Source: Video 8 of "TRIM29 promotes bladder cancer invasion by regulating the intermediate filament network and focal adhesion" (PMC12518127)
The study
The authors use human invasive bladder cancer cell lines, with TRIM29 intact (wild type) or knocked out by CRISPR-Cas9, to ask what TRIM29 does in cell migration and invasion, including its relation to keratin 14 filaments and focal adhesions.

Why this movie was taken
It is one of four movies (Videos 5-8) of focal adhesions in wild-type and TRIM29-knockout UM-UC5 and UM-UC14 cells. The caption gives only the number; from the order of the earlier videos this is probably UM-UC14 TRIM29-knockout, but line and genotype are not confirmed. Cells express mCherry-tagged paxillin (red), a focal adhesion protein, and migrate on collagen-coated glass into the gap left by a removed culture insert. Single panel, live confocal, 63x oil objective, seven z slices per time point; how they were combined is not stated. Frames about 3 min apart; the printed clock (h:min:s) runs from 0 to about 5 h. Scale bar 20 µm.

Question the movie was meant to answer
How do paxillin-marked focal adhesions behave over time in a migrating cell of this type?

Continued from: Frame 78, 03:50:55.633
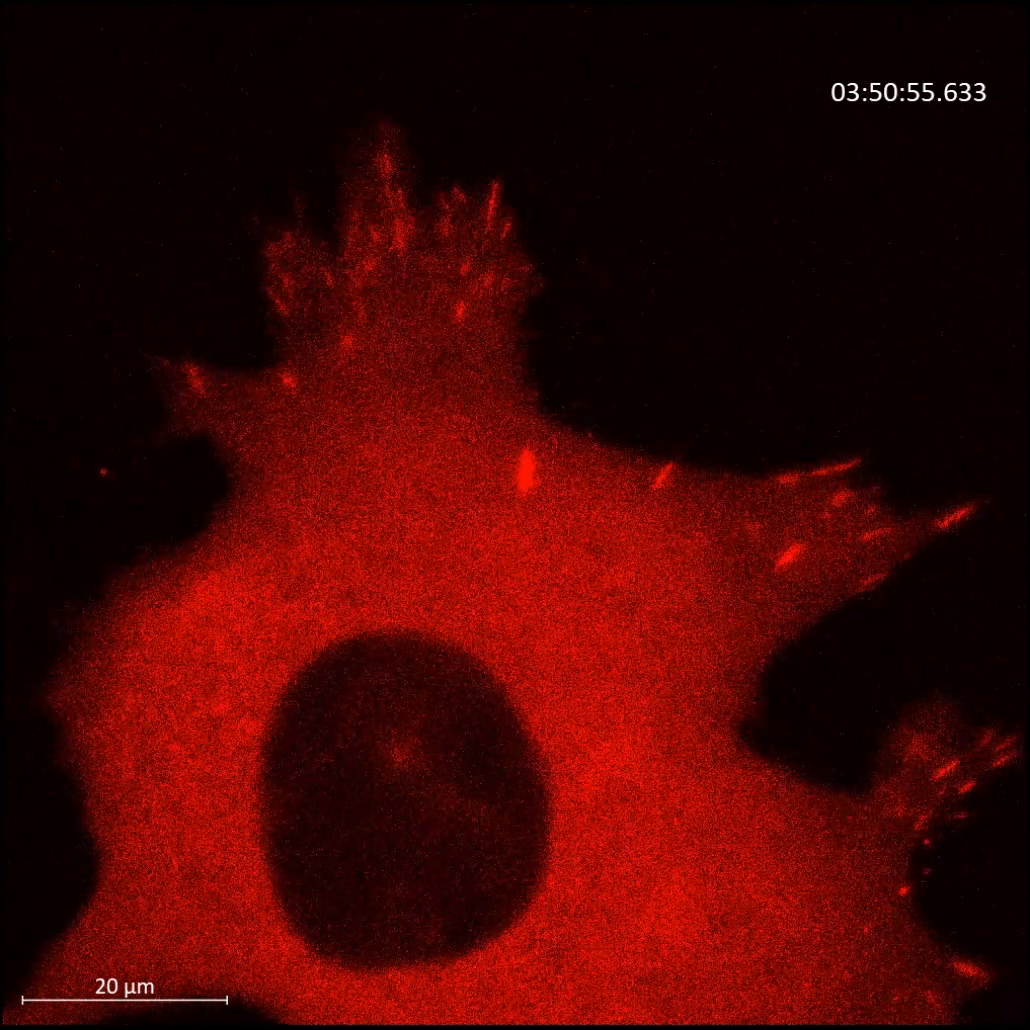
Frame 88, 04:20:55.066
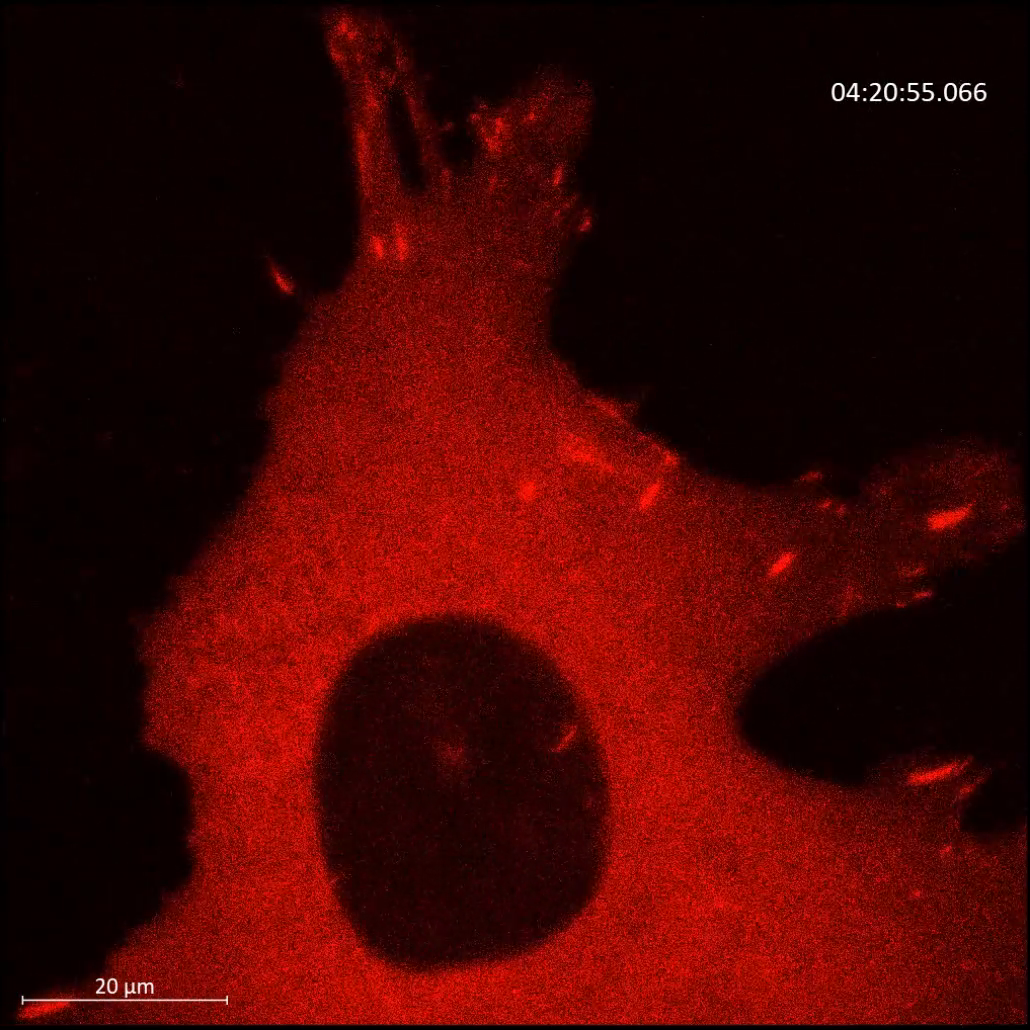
The cell keeps its new front but breaks it into arms. The lamella's centre thins into two parallel strands reaching about 11 µm farther, with short plaques at their base, while from 4:05 a fresh lobe buds from its flank and extends about 20 µm by 4:21, probably by branched actin assembly. The opposite side withdraws, stranding a plaque beyond the visible margin. This plaque then shifts about 2 µm toward the cell, so a thin retraction fibre may still tether it.

Older adhesions diverge. The protrusion across the arc keeps its tip plaque nearly fixed, and it thickens before sheet spreads past it after 4:14, consistent with reinforcement under load. The inner plaque of the former in-line pair, near the new front's base, holds until 4:12, then dims.

The nucleus shifts about 5–6 µm, mostly sideways, away from a flank that draws in 8–9 µm. A streak appears just inside its outline by 4:14 and shifts about 1 µm inward by 4:21, partly as more of it emerges; possibly this is an adhesion beneath the nucleus, unmasked where cytoplasmic paxillin is sparse. If so, further adhesions may lie unseen under the bright cell body.

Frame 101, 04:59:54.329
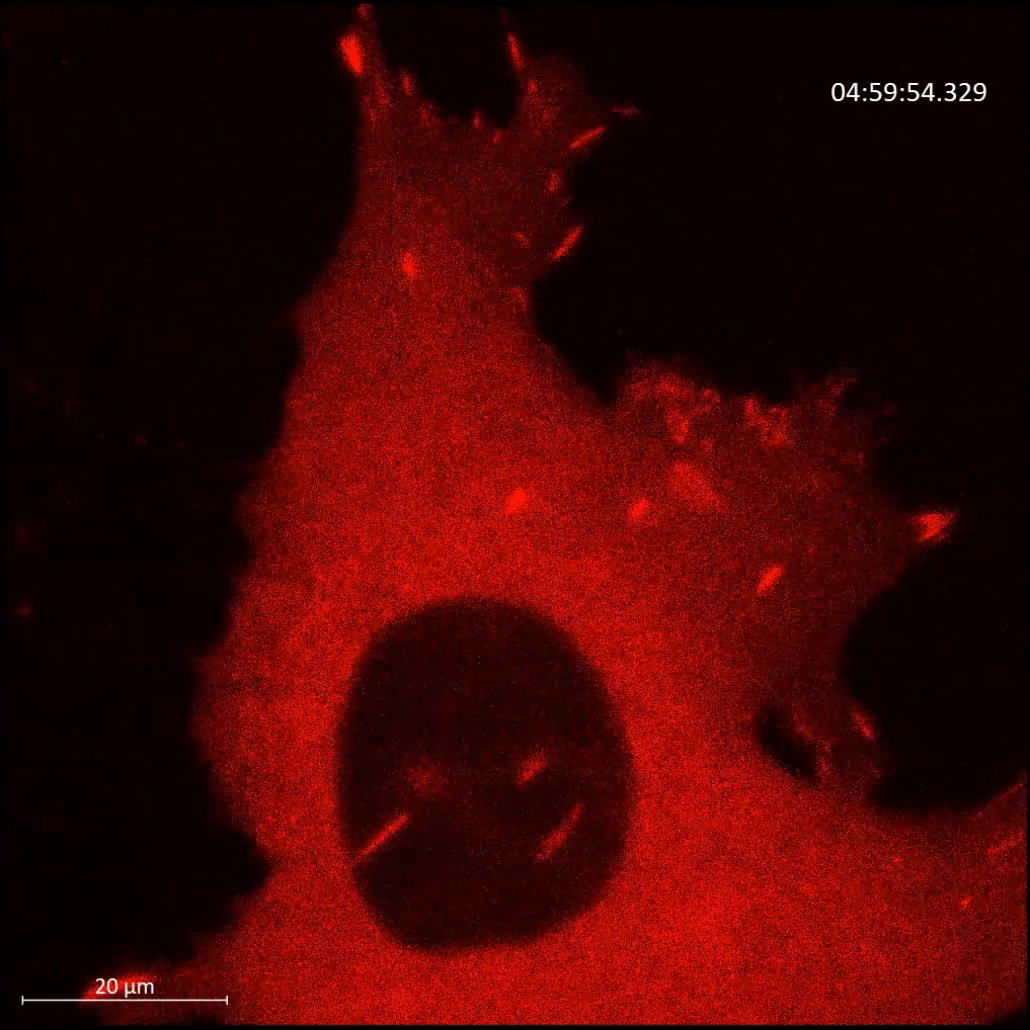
The cell spreads in bursts at its front while adhesions under its nucleus slide inward, probably under actomyosin tension. Three roughly parallel paxillin streaks now lie within the nuclear outline. Those nearer the front slip about 3–4 µm rearward while the nucleus makes a net advance of about 3 µm, gaining nearly 4 µm by 4:51 and then slipping back almost 2 µm; the streak at the opposite side lengthens and slides about 5 µm inward. This convergence fits ventral adhesions, not folds carried by the nucleus.

A bud on the concave arc collapses to a spike by 4:42, but from 4:54 a ruffled sheet advances about 10 µm. Another sheet closes most of the neighbouring bay, leaving a small bare window. The arc's tip plaque and three inner plaques outlast these cycles, shifting only 1–2 µm even beneath thick cytoplasm. At the forked front, flank plaques mature to about 4 µm after their lobe withdraws. The stranded plaque is briefly re-covered, then lost by 4:33.

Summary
A migrating cell pushes its edge forward, probably by branched actin assembly, grips collagen through integrin adhesions containing paxillin, and pulls its body along with actomyosin tension. Over 5 h this cell advanced in cycles, with many protrusions short-lived. It lost an early tapered protrusion within six minutes, collapsed a large lamella by 1:00, withdrew a long arm by 2:18, and surged about 26 µm after 2:45 only to retreat by 3:12. From 3:18 it built a broader front in a neighbouring bay, extended it nearly 40 µm by 3:51, and split it into arms by 4:21. The nucleus followed unevenly, fastest between 1:09 and 2:06, and ended nearly 50 µm from its start. Small adhesions formed in new sheets; some vanished, while others lengthened and anchored concave edges between protrusions. By 5:00 paxillin streaks lay within the nuclear outline, probably adhesions beneath it.

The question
Focal adhesions in this cell have mixed fates. Many small ones disappear with their sheet, while others last tens of minutes to over an hour, as at the forked protrusion's base (1:09 to about 2:20). Some grow to 4 µm or more, and two in line met to form a chain of 8–9 µm (2:33–3:12) before parting. Many mature plaques stay nearly fixed as the edge advances and retreats, but others slide inward by several micrometres (2:33–3:51, 4:21–5:00). Two inner plaques lost their signal while the cytoplasm around them grew no brighter (1:39–1:42, 1:59–2:06), which points to disassembly rather than masking. The movie answers the descriptive question partly. Three-minute sampling misses rapid turnover, and bright cytoplasmic paxillin can hide small plaques. One cell of unconfirmed genotype, without its counterpart, cannot show what TRIM29 does.

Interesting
Paxillin streaks within the nuclear outline at 5:00 converge by 3–5 µm while the nucleus advances. They may be ventral adhesions under actomyosin tension. I am fairly confident they are beneath the nucleus; image separate z slices or TIRF with labelled actin, then inhibit myosin.

The retracting arm thins to strands at 2:15 and leaves paxillin plaques beyond its visible margin, fixed in place, some until 2:33. The cell may have torn off adhesions, or dim retraction fibres may still hold them. The stranding is clear, its cause is not. A membrane marker would reveal fibres, and co-labelled integrin would show which components remain.

A faint, diffuse paxillin spot recurs inside the nuclear outline from the start to 5:00, travelling roughly with the nucleus while changing position within it; between 2:39 and 3:24 faint lines run out from it. Paxillin cycles between nucleus and cytoplasm in other cells, and leptomycin B blocks its export (PMC4895192), but a groove filled with cytoplasm, or the centrosome region pressed against the nucleus, could look the same. My confidence is low; use z sections with nuclear-envelope, nucleolar and centrosome markers, and block nuclear export.

